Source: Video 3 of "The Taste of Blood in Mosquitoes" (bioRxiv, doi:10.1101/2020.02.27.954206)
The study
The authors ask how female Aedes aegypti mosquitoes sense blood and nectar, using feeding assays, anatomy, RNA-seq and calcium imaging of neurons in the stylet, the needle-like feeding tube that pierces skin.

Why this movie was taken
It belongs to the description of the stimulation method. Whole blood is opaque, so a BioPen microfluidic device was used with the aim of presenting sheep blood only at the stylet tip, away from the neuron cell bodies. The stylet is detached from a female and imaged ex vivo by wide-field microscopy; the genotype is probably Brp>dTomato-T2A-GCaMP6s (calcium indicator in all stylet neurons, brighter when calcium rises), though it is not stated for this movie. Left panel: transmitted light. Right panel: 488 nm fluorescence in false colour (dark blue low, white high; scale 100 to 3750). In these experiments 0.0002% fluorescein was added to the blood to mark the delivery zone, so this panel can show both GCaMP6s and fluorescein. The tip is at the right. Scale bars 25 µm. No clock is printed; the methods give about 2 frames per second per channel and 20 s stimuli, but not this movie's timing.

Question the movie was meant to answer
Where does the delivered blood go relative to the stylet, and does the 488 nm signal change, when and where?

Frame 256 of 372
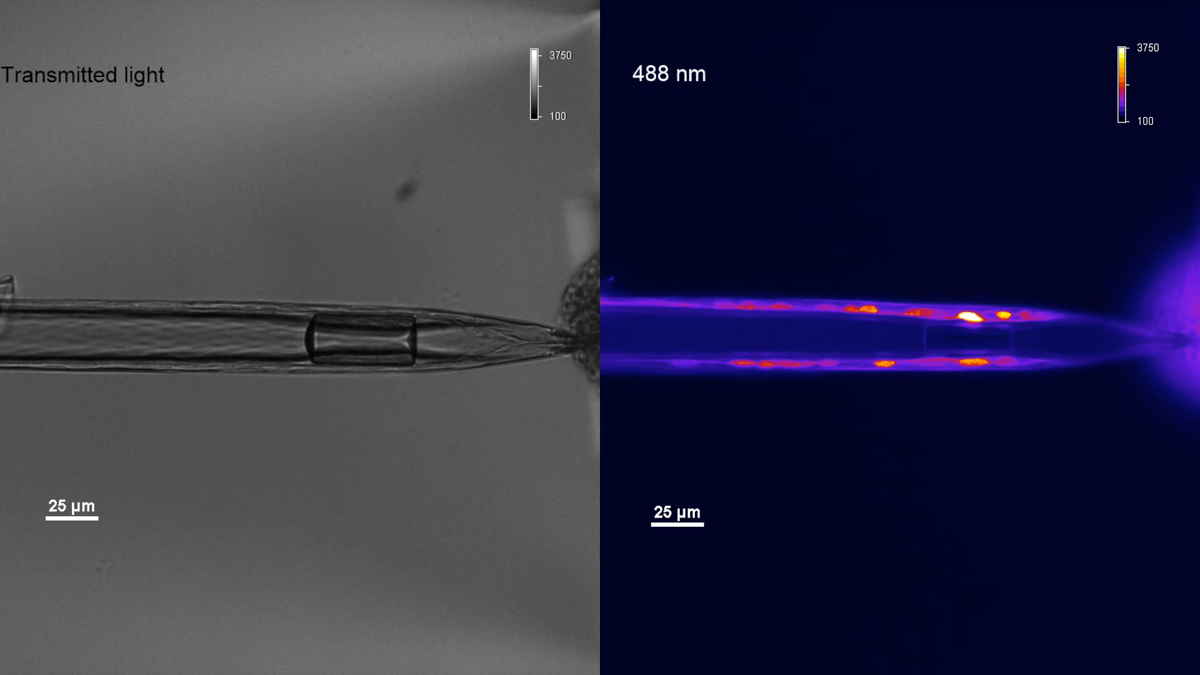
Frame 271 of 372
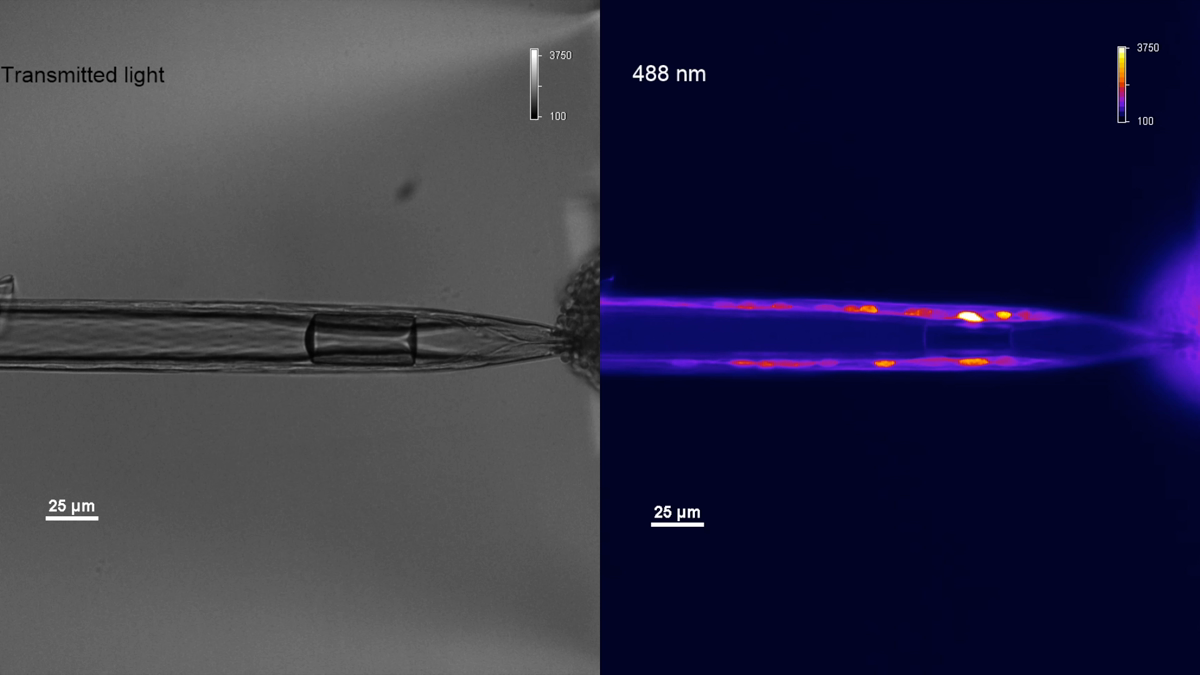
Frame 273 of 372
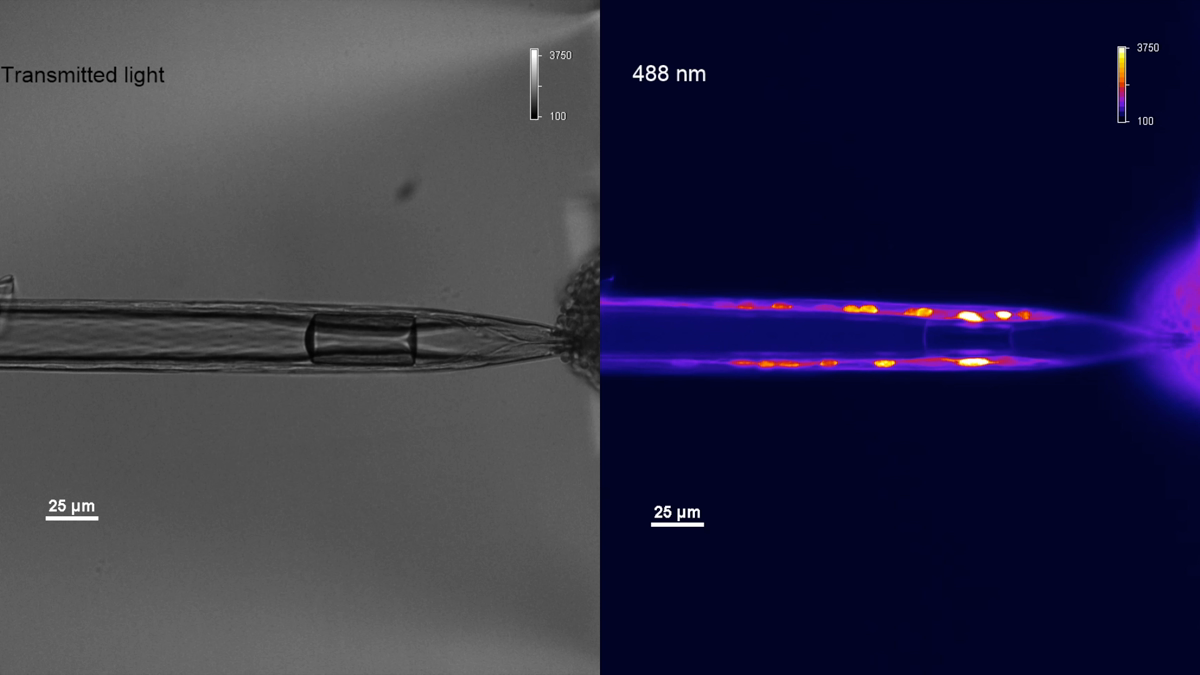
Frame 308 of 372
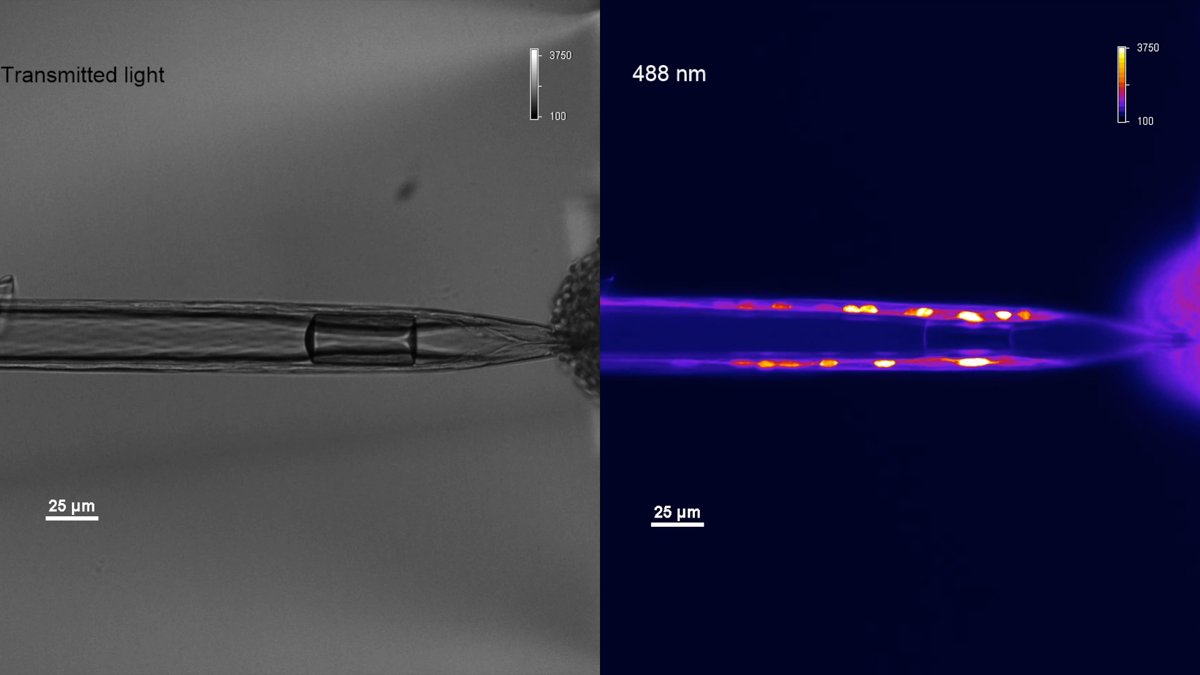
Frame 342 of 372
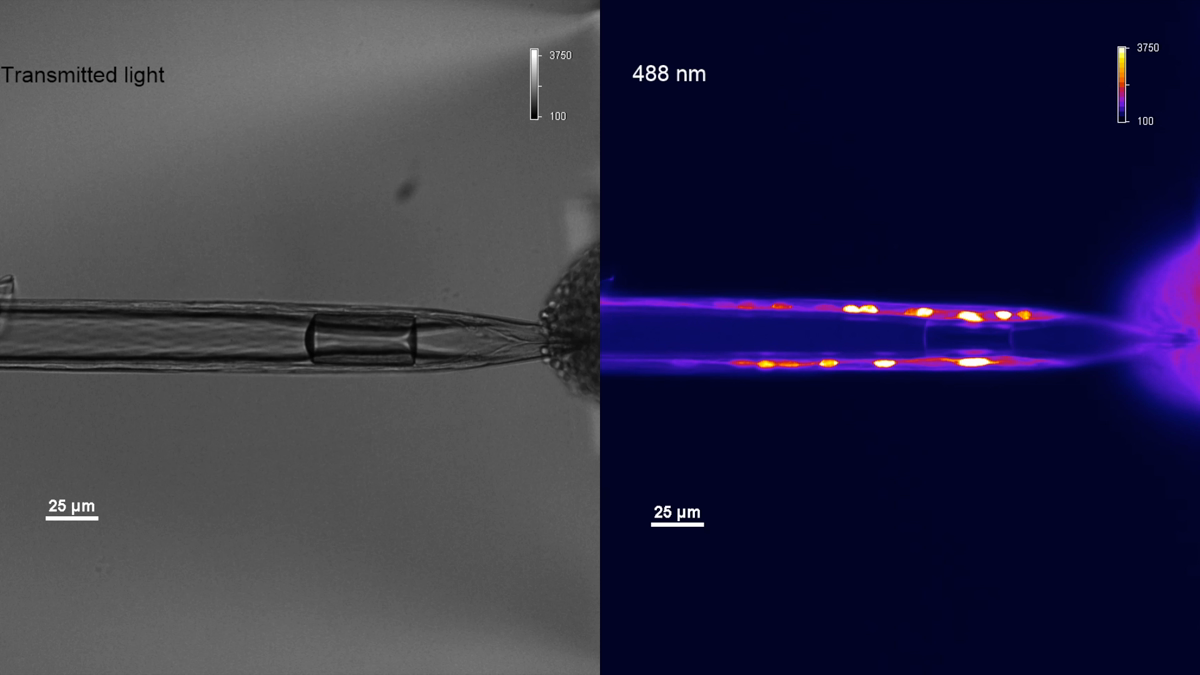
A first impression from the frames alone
Early responders sag under continued blood while cells at a matched distance in the opposite wall keep rising. Seen: two far somata in one wall brighten in the first responding exposure (256), peak around 273-291, then lose about 15-20% of their rise by 361. Somata at roughly the same distance in the other wall still brighten by shrinking steps. Inference: distance from the tip, illumination, bleaching of the whole tissue or stimulus loss cannot easily explain opposite trends. The far pair may adapt faster, carry a different receptor, or mainly detect blood onset, while the others report its continued presence. The stimulus itself does not weaken, since the red-cell dome and dye halo are kept or grow. The sag is small and only a few exposures long.

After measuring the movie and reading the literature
Some blood-tasting neurons fade while blood stays
When blood touches the tip of a mosquito's feeding needle, some nerve cells brighten at once and then fade while the blood is still there, whereas others keep brightening; the authors already plotted and mentioned these different response shapes.

Taste neurons in the mosquito stylet have cell bodies far behind the tip. When blood arrives, they do not all follow the same course. Two upper-wall somata about 205 and 222 um back jump in the first responding exposure, peak in the second, then lose 16% and 22% of their rise. Two lower-wall somata about 180 and 212 um back rise throughout. These four are unclipped, drift is under a fifth of a pixel, and raw colours show the same reversal. The observation stands for one animal, one pulse and seven responding exposures.

It is not a wall rule. Of 18 soma regions, 7 are too clipped to judge. Of the other 11, 4 sag by at least 15% (only 2 with large rises), 2 plateau and 5 rise; a weak lower-wall region at ~223 um also sags.

It repeats as a kind of behaviour. In Video 4, 5 of 12 regions sag in all three blood pulses and the ranking repeats (rho 0.96-0.98); water gives no comparable response. In Video 5, 7 of 16 sag in blood. Sagging cells tend to lie further back, so distance is not fully excluded as a covariate.

The paper already says so: neurons have unique waveforms, stable across presentations, and Fig 4I plots a sagging, a double-peaked and a rising neuron. Ir7a neurons in Fig 6I peak and decline. Cell-specific dynamics are therefore supported; 'onset detector' is not, since 78-84% of the rise remains at the end.

The cause is untested. Three measurements hint at a falling ligand. All 7 sagging Video 5 regions sag less in Mix+ATP, 4 of them ending at 86-95% of peak. In Video 4 all 5 sagging regions run down to 36-74% of their first peak by pulse 3, while the other 7 keep 84-101%. A few show a small bump at blood removal, but only 3 of 12 in two or more pulses. Other results go against it: the link with Mix+ATP/blood peak ratio is not significant (rho -0.44, p=0.10), Ir7a cells decline in bicarbonate alone, and Fig 4I's sagging neuron does not run down. Indicator or display saturation may also hide sag in Mix+ATP. Adaptation remains at least as likely. Raw traces with apyrase-treated blood, an isotonic bath and single ligands would decide it.

Verdict: real, repeated, already in the source paper; modest interest for the open cause.

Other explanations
1. Intrinsic adaptation or a different receptor, about 0.5. For: Ir7a neurons peak then decline even in bicarbonate alone (Fig 6I); neighbours in the same blood hold or rise. Against as sole cause: 4 of 7 Video 5 regions that sag in blood end Mix+ATP at 86-95% of peak.
2. A ligand that falls at the tip (for example free ATP), about 0.3 as a contributor. For: that contrast; run-down in 5 of 5 sagging Video 4 regions. Against: sag vs Mix+ATP/blood peak ratio not significant (rho -0.44, p=0.10, n=15); 3 of 7 keep more sag in Mix+ATP (L391 61%, U424 74%, U308 82%); Ir7a cells decline without ATP; Fig 4I's sagging neuron does not run down; near-saturated indicator or display could hide sag in Mix+ATP for L450.
3. Bleaching, drift, focus: under 0.03 (drift 0.15 px or less, neighbours rise).
4. Clipping or lookup error: under 0.03 for the four compared cells, but 7 of 18 regions are clipped.
5. Weakening delivery overall: dye halo grows over pulse 1 of Video 4 (0.30 to 0.38) and blood in Video 5 (0.12 to 0.17), with a brief early dip in pulses 2-3. Dye does not report each ligand.
6. Distance behind the tip: sagging cells tend to be proximal (rho 0.64 and 0.59, p about 0.02), so position is a real covariate; matched cells here still diverge.

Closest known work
Nearest: source preprint 10.1101/2020.02.27.954206 (no PMC id; opened): same organ, stimulus and movie series; states and plots the waveform variety. Left over: only the timing of this one pair, and the run-down and blood/Mix+ATP contrast in Videos 4-5. PMC8709573 (opened, passages): Drosophila larval taste organ; different neurons of one organ show ON, late/OFF and drop responses; other species, pure tastants. PMC10656072 (not opened, opening only): Drosophila OFF responses. PMC11536708 (not opened, opening only): Aedes feeding responses to ATP; behaviour, no neuron kinetics.

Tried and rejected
Textbook Fire table alone: 95th-99th percentile residuals 24-37 RGB units, replaced by a fitted table. Strict wall rule: rejected (lower 745 and 790). Onset detector: not supported (most rise remains). Drift, clipping and bleaching: rejected for the four compared cells. Sag vs Mix+ATP/blood ratio: not significant; blood vs Mix+ATP end/peak also uncorrelated (rho 0.34, p=0.22). In Video 5 a few cells sag slightly more in Mix+ATP (L510 82 to 77%, U406 89 to 86%, U498 96 to 88%). The bump and run-down correlations share denominators with sag, so their rho values are inflated. Some Video 4/5 regions may include neurites or neighbours; clipped or near-clipped: L457 (Video 4), L412, U444, L450 (Video 5). Seven literature searches found no closer stylet kinetics paper; a weak null.

